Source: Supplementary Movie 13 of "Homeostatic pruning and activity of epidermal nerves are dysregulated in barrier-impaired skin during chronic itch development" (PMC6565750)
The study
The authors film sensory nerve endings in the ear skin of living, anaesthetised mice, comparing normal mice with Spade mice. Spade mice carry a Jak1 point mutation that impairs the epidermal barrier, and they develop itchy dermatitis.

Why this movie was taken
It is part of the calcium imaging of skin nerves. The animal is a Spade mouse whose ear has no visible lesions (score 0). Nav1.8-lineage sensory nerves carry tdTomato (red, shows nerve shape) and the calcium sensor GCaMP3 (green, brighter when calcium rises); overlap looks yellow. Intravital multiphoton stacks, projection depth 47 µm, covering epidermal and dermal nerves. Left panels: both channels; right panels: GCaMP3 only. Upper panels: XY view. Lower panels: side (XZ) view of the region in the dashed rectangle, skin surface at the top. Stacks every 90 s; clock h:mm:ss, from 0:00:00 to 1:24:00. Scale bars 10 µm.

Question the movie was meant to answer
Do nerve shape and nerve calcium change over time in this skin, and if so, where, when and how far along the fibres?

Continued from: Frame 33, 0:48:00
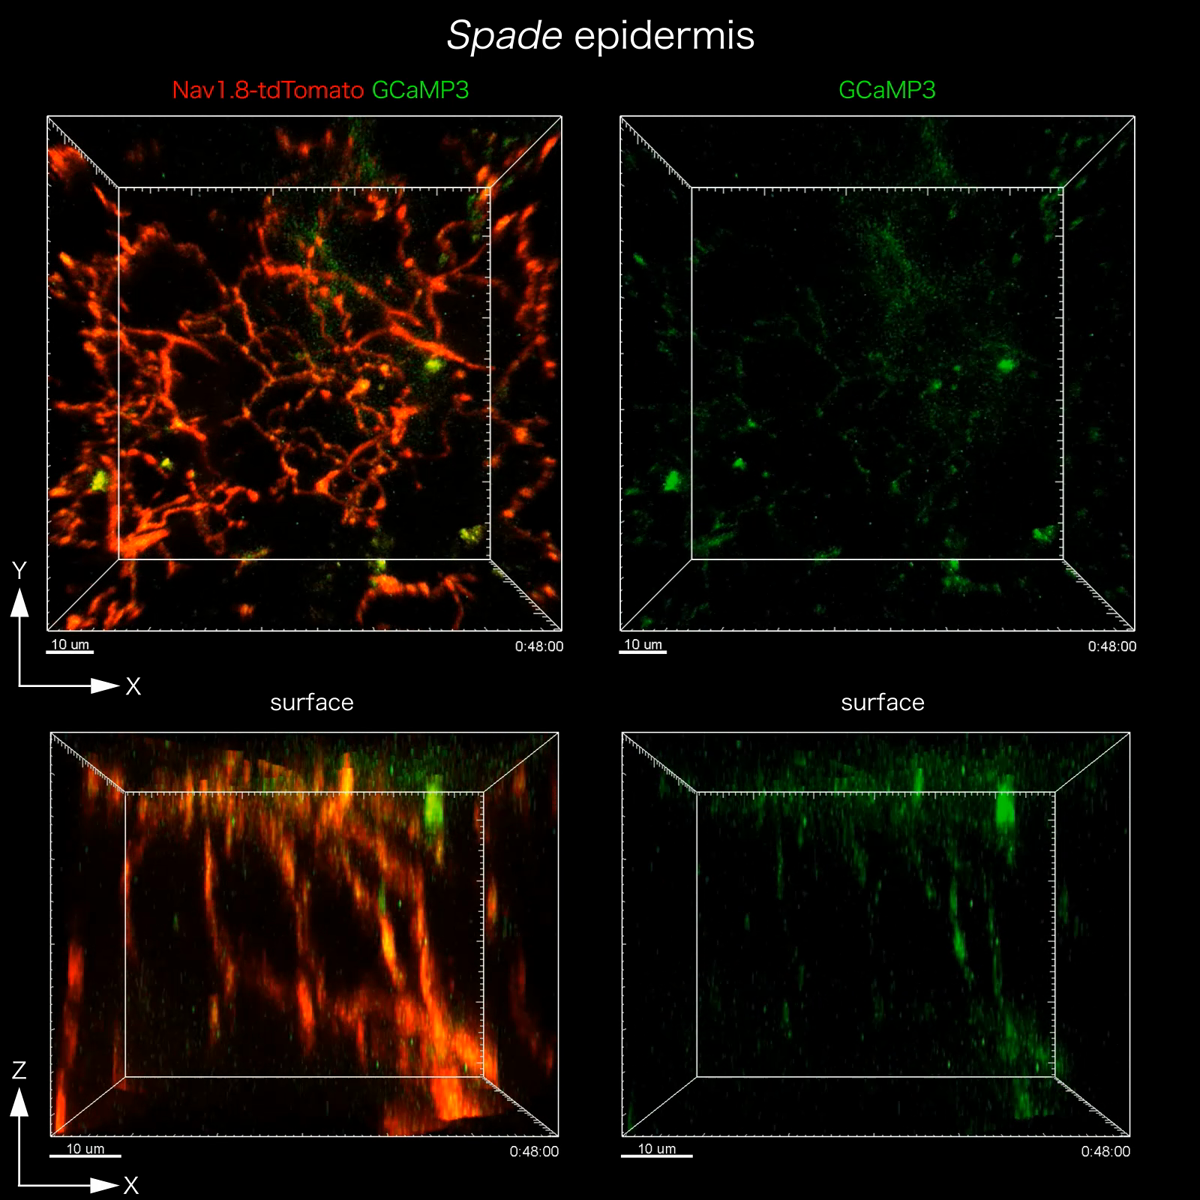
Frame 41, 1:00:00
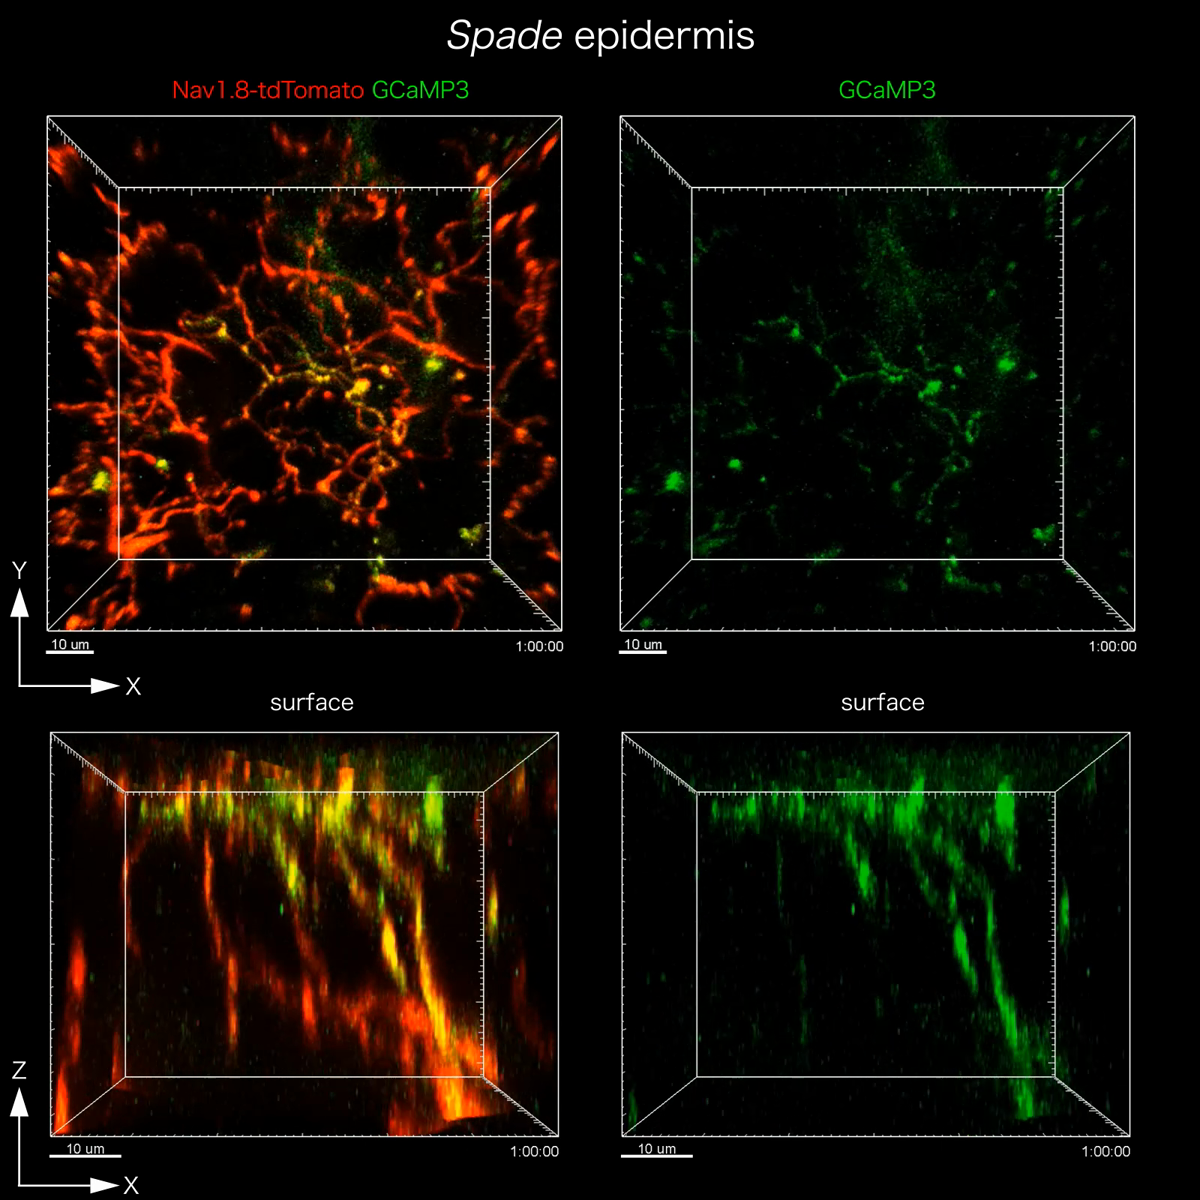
A connected set of sensory branches has now fired up its calcium, the first strong and long-range activation in this skin. The endings are near baseline until at least 57 minutes, but by 1:00:00 GCaMP3 lights beaded terminal branches, several ascending fibres and a narrow strand reaching the deep trunk. The branch that brightened weakly between 0:24:00 and 0:39:00 takes part along its whole length, out to its tip, at three to four times its resting signal; the strand and trunk roughly double. tdTomato does not brighten to match, and the tdTomato-poor spot stays constant, so focus cannot explain it.

The rise is selective: neighbouring fibres and much of the deep bundle remain quiet. One ascending fibre, probably the parent of that branch, lights only in its upper part and stays dark below, so the visible route into the trunk is a different fibre. One axon with overlapping branches, or a few axons, could produce this. Calcium entry through channels opened by spikes probably recruits the system, perhaps after an irritant crosses the weakened barrier near its tips, though no trigger is visible. Spikes cross this distance far faster than the three minutes between stacks shown, so the direction of spread is unresolved.

The fibres keep their routes, and tdTomato is still continuous along the branch.

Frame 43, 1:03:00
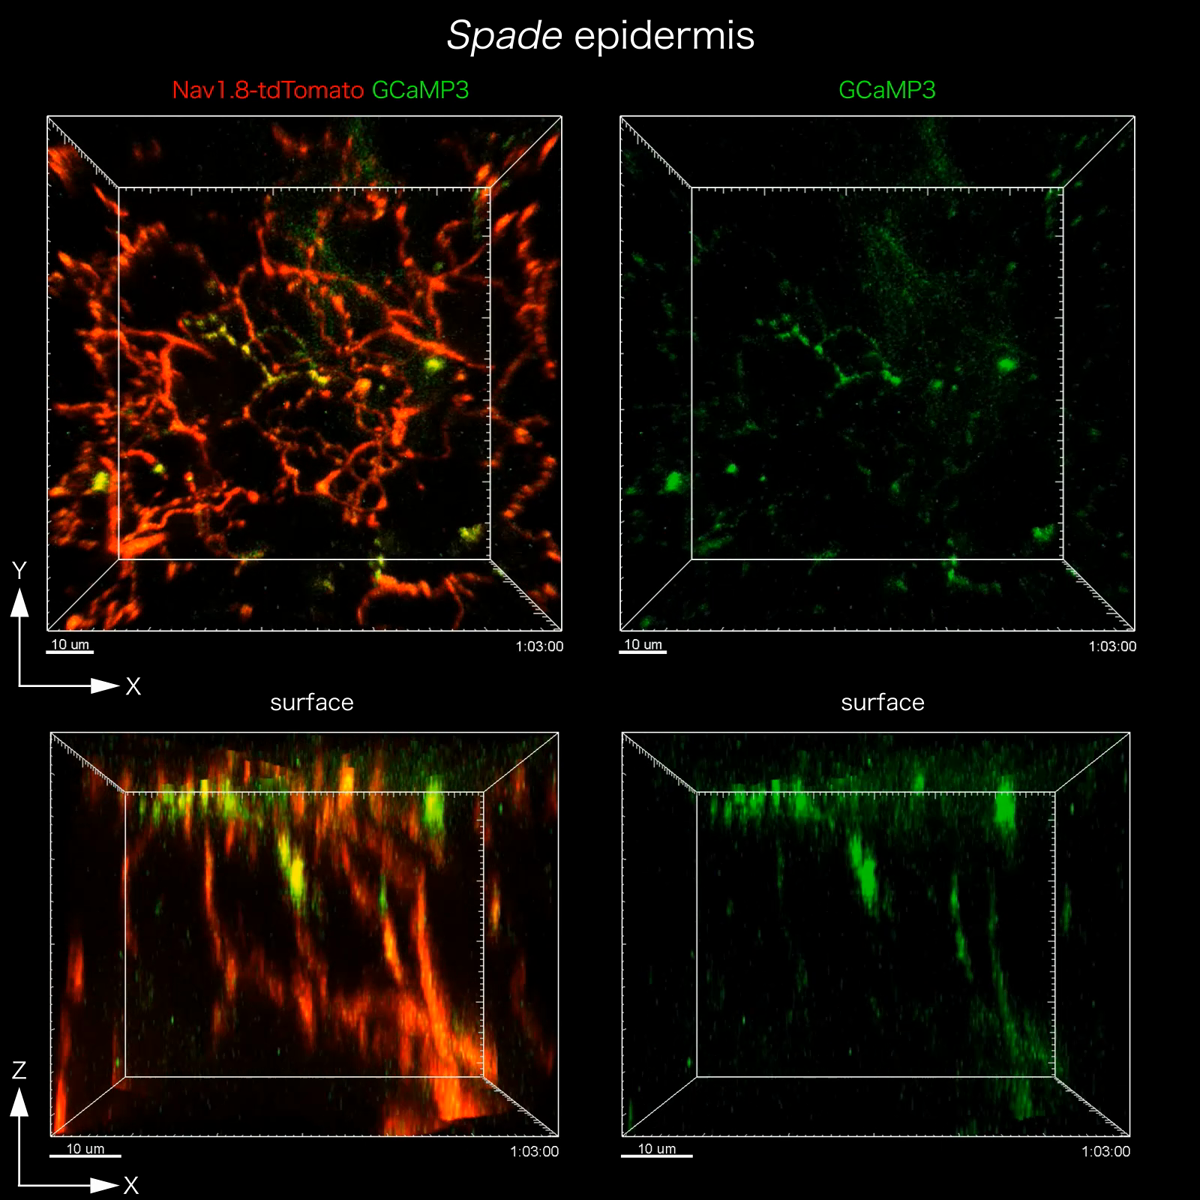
The long-range calcium rise has collapsed, but the branch with the earlier weak rises keeps its calcium high and is starting to break up. By 1:03:00 GCaMP3 is back near baseline in the beaded loops, the connecting terminals and the strand into the deep trunk. tdTomato still outlines these fibres, so their calcium has fallen, probably because pumps and exchangers cleared it once firing stopped.

The branch, already raised at 1:00:00, stays as bright at its tip and gains up to a half more signal along the rest. The upper stretch of the ascending fibre beneath it, probably its parent, also brightens further, while below that stretch GCaMP3 stays dark. Sustained channel opening, store release or entry through damaged membrane could hold calcium up here.

tdTomato shows the structural change. It was continuous along the branch at 1:00:00, but now thin links between swellings have dimmed, leaving gaps over about a quarter of the length, while one swelling has become nearly half as bright again. A thin loop joined to the branch is also becoming a row of dots. Axoplasm collecting into swellings as the links narrow is typical of axonal beading. Calcium therefore rose strongly before or as the beading began, within three minutes, which is too close to tell cause from consequence. The main fibre routes are unchanged.

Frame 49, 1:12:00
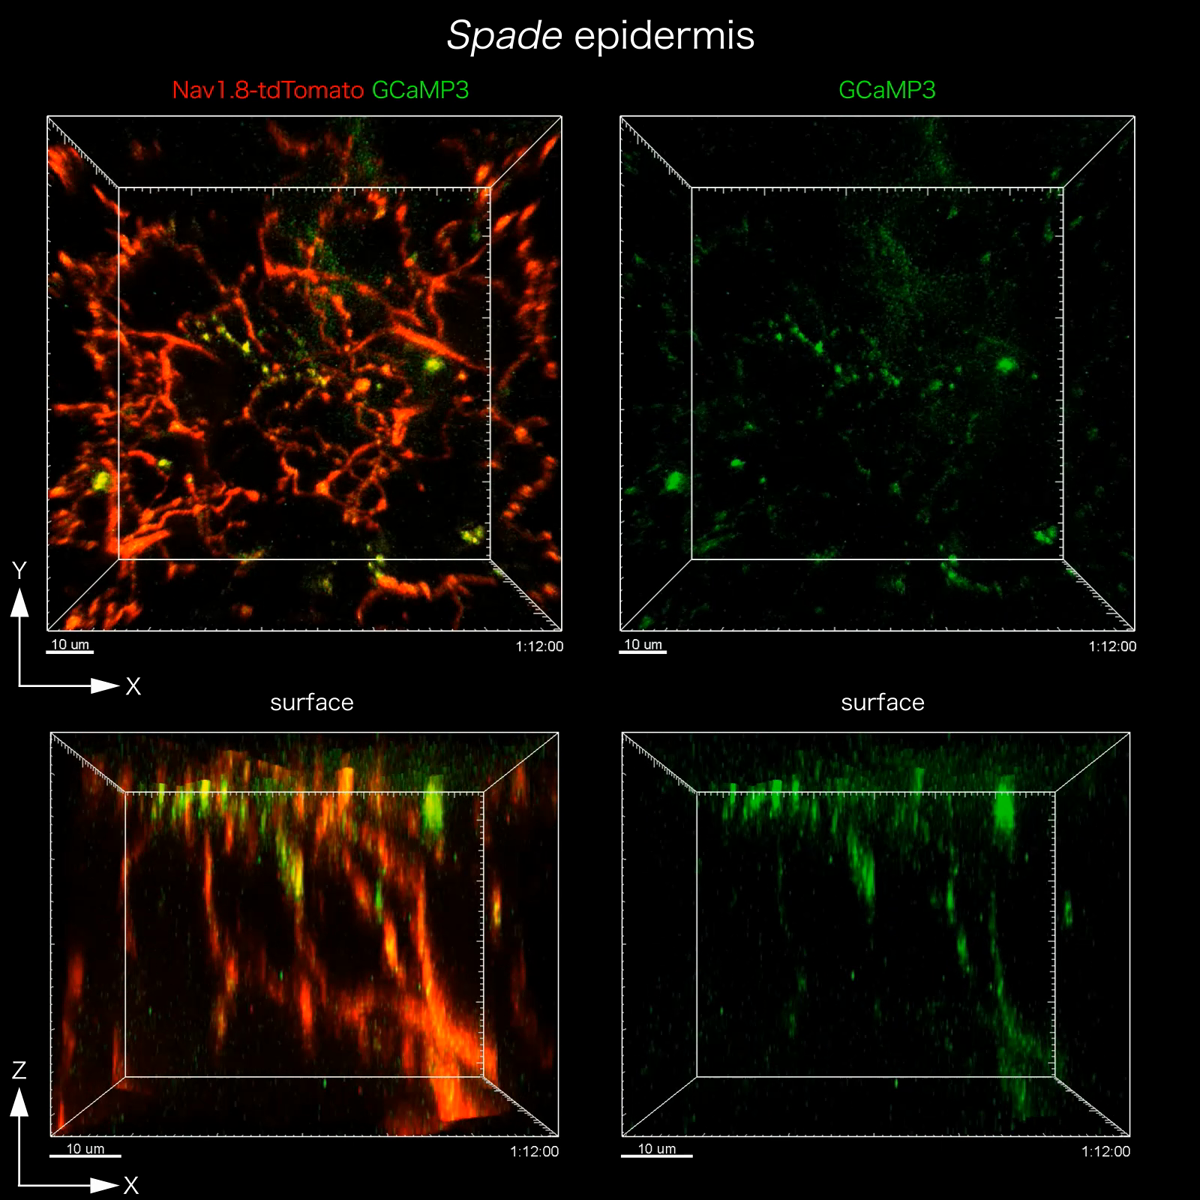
The active terminal branch breaks up further, while calcium begins to fall in the fibre beneath it. The gaps already present at 1:03:00 widen, and by 1:12:00 mainly separate bright beads remain along the same path, with about a third of its length lacking clear tdTomato. The thick fibres nearby stay continuous, so neither falling calcium nor a focus shift explains this well.

The ascending stretch stays bright until about 1:09:00, then dims and narrows while tdTomato still outlines the fibre. GCaMP3 also begins to fall in the part of the branch nearest this fibre and at the outermost tip, but not in the beads between. The clear loss is therefore confined to the distal branch and its thin side loop, with no rise spreading to the trunk. In cultured sensory axons, calcium entry promotes calpain breakdown of the cytoskeleton, but cutting an axon also lets calcium in at once (PMC8973397). Local pruning is probable here, and the calcium that outlasts the first break could be driving it, resulting from it, or both. Links too thin to resolve could still join the beads.

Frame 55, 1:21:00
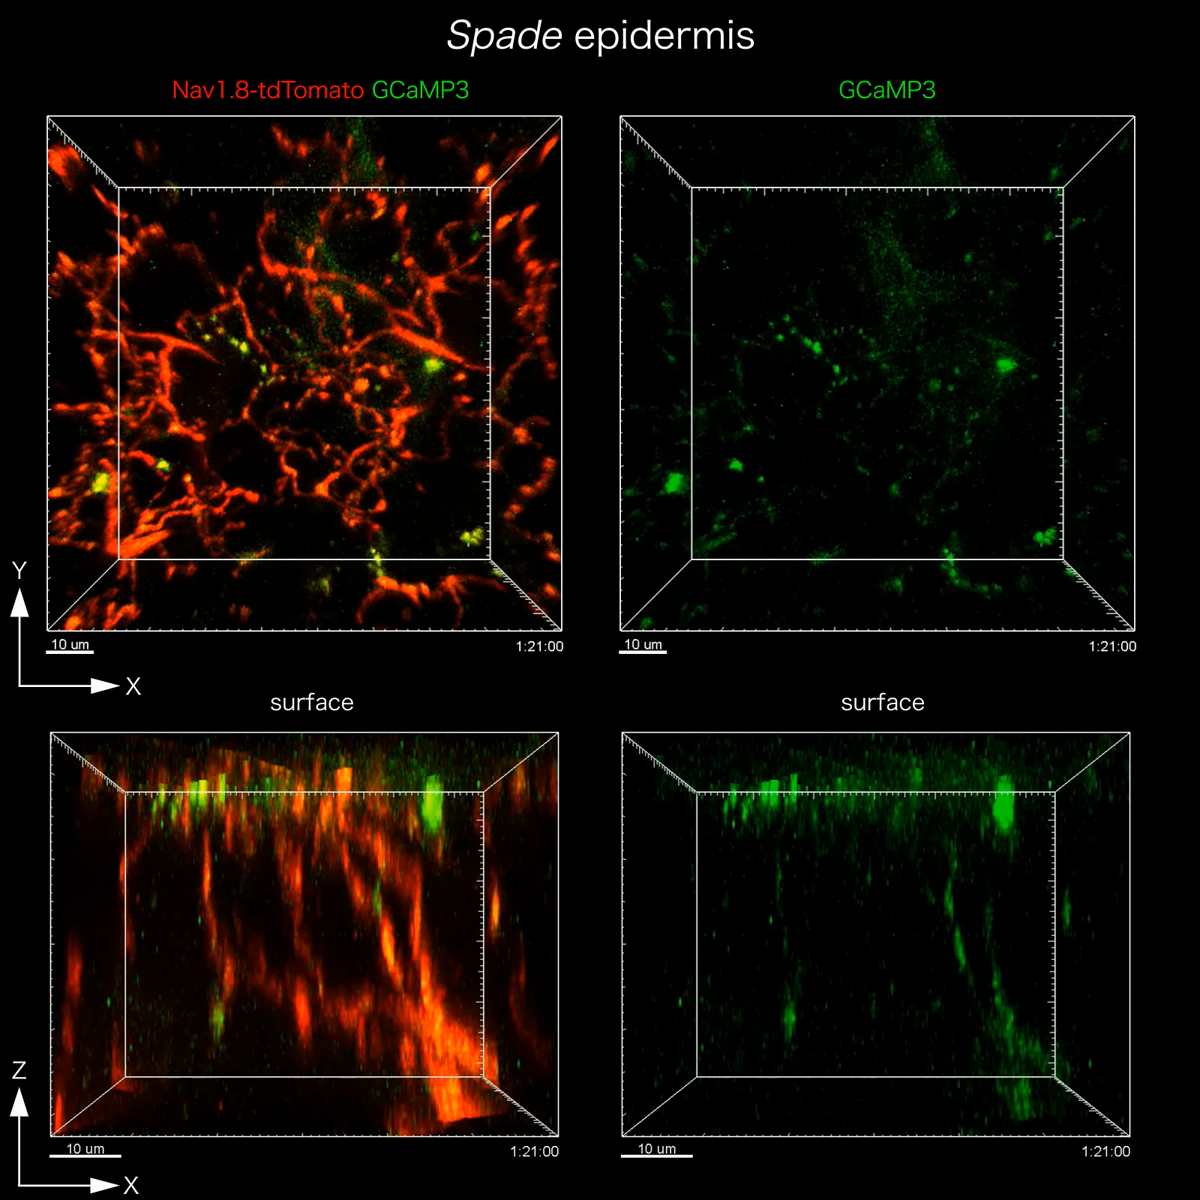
The terminal branch stays broken into separate beads while its probable parent fibre clears its calcium, which strengthens the reading of local pruning. In the ascending stretch, GCaMP3 fades sharply by 1:15:00 and is near or below its old baseline by 1:21:00, yet tdTomato still outlines the fibre. The fibre has therefore probably restored its calcium rather than degenerated.

The beads now behave in two ways. Those nearest the parent lose their GCaMP3 signal in step with it but keep their tdTomato and their positions, so they have not vanished. Those farther out along the middle of the branch stay bright in both channels, while the extreme tip slowly fades. The inner beads may still be joined to the parent, or at least still pump out calcium, whereas the outer ones are probably severed fragments that cannot. Loss of sensor from the inner beads would look similar. Phagocytes might later take up the fragments: Langerhans cells do most of this in injured adult zebrafish skin (PMC10110399), but no such cell is labelled here. Unresolved links remain possible, and no continuity returns.

The deep end of another ascending fibre gains GCaMP3 from 1:15:00 and reaches about three times its earlier level, with no matching rise in tdTomato. It does not spread upward and probably reflects local calcium entry. Neighbouring fibres and the trunk keep their routes.

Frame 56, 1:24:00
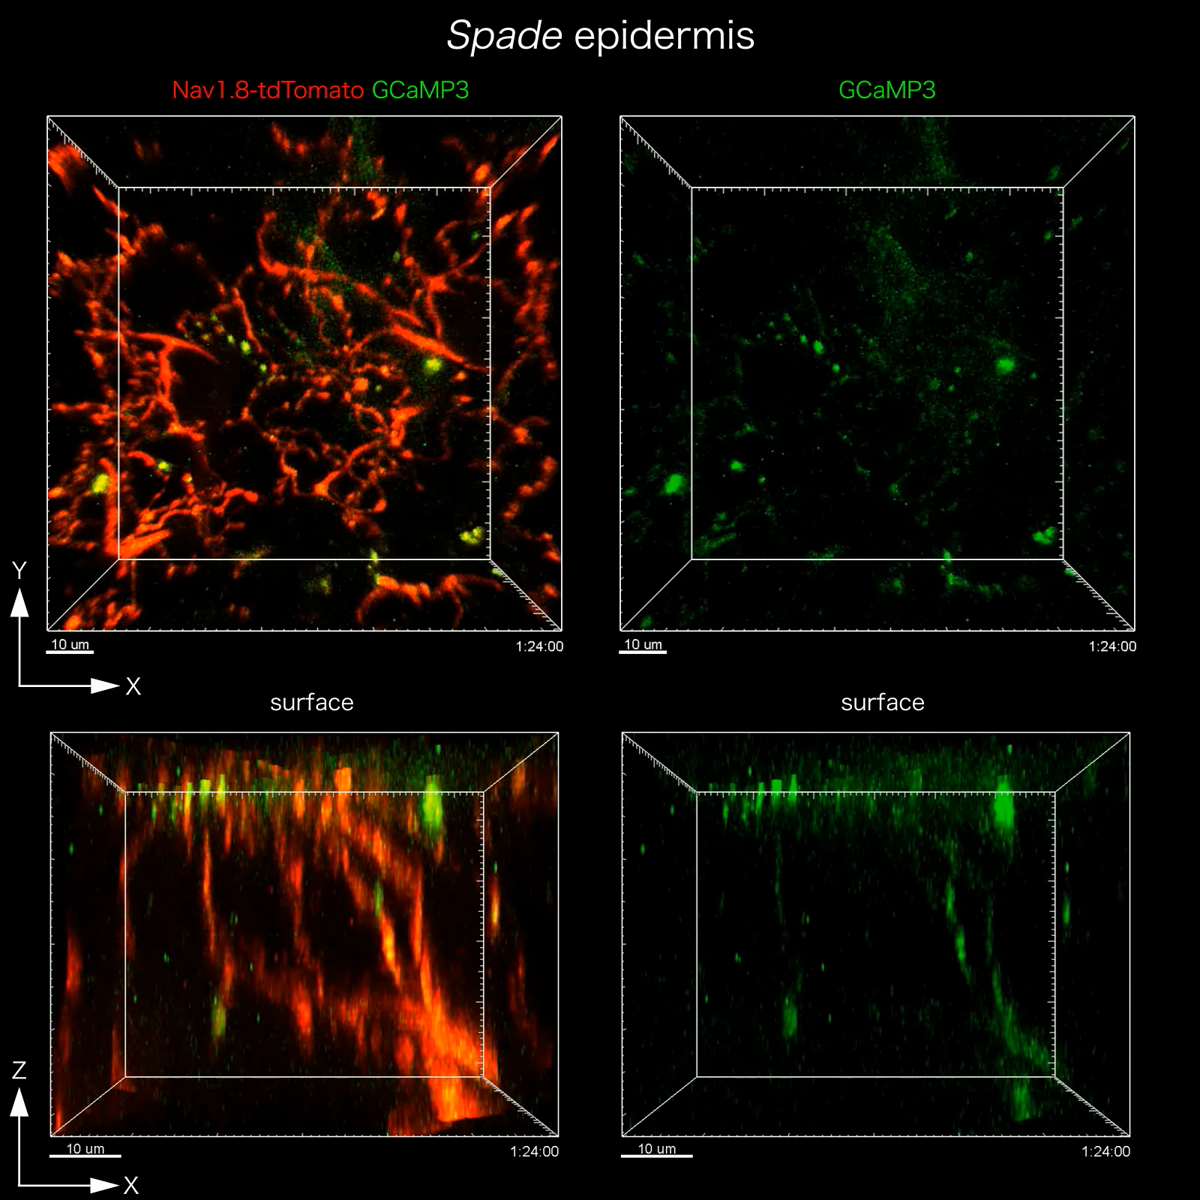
The terminal branch remains in pieces at the end of the movie, while the fibre that probably carried it survives with low calcium. By 1:24:00 the outer beads keep their positions along the old path and stay bright in both channels, with no tdTomato bridge re-forming and no new sprout. The inner beads, nearest the parent, still show tdTomato but little GCaMP3. Persistence across several stacks favours real fragmentation over a passing focus shift, and the outer beads' lasting GCaMP3 signal fits severed pieces that can no longer clear calcium, although trapped sensor or unresolved links could look similar. No clearance of the fragments is visible.

The deep GCaMP3 patch also persists without spreading. It lies at the lower end of a different ascending fibre from the probable parent.

Elsewhere, routes and calcium are steady. In this lesion-free skin the structural loss stayed distal and began within three minutes of a strong calcium rise in the same branch. This fits calcium-linked pruning, but the movie cannot show whether calcium triggered the break or entered through it.

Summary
Nav1.8-lineage sensory axons climb from a deep, probably dermal bundle and branch just below the skin surface. Channel opening or spikes raise their calcium, and pumps and exchangers clear it. For most of the first hour the arbor was quiet and its routes stable. One superficial branch, however, showed weak, repeated GCaMP3 rises: doubtfully at 0:15:00, then at 0:24:00, at 0:30:00 to 0:33:00 and most clearly at 0:36:00 to 0:39:00, each without a matching tdTomato change.

By 1:00:00, calcium had risen strongly in this branch, other terminals, several ascending fibres and a strand into the trunk. Most of this was gone by 1:03:00. The branch and the upper part of its probable parent instead stayed bright or brightened further, and tdTomato gaps had already opened between swellings that were still joined at 1:00:00. By 1:12:00 the branch was mainly separate beads. The parent lost its calcium signal by about 1:18:00 to 1:21:00 but kept its structure. The beads nearest it lost GCaMP3 at the same pace but kept tdTomato, while beads farther out stayed bright in both channels to 1:24:00. Local pruning with high calcium is the likely reading.

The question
The movie answers clearly for this region that both calcium and shape change, and partly how far and why. Calcium changed at three scales: weak repeated rises within one branch, a brief rise reaching the trunk (1:00:00), and a longer one in that same branch and its upper parent fibre (1:00:00 to about 1:12:00, longer in the outer beads). Clear shape change was confined to the distal branch and a thin loop joined to it. Compare its continuous tdTomato line at 1:00:00 with the gaps at 1:03:00 and the beads at 1:12:00 and 1:24:00.

The clock steps three minutes between the stacks shown, which hides the direction of spread and whether calcium rose before or through the first break. One field cannot implicate the mutation. In the companion normal-mouse movie, GCaMP3 also rises locally in endings that later shrink or disappear, so a local rise around pruning is not special to Spade skin; its shallower volume cannot show whether a signal reaches the dermis.

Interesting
First, the long-range rise reversed without visible damage in most branches, but the one branch that had been active before fragmented within three minutes. Earlier local calcium load may have primed it, or something damaging the branch may have caused the rises. Confidence is moderate for the sequence and low for causation. Faster imaging of many branches, with and without calpain inhibition, would test it.

Second, the fragments split into two groups: inner beads cleared calcium with the parent, outer beads did not. The functional cut may therefore lie partway along the branch rather than at its junction with the parent. Confidence is moderate for the pattern, low for the mechanism. Photobleaching single beads would test continuity, and labelled Langerhans cells, macrophages and keratinocytes would show what takes up the fragments.

Third, the weak rises between 0:24:00 and 0:39:00 marked the branch that was later lost. Repeated local calcium entry may identify vulnerable endings, perhaps those at tight junctions being rebuilt, which are not labelled here. Confidence is low to moderate, because each rise was only slightly above the fluctuation of quiet fibres. Faster ratiometric imaging with a tight-junction reporter in many fields would test this.

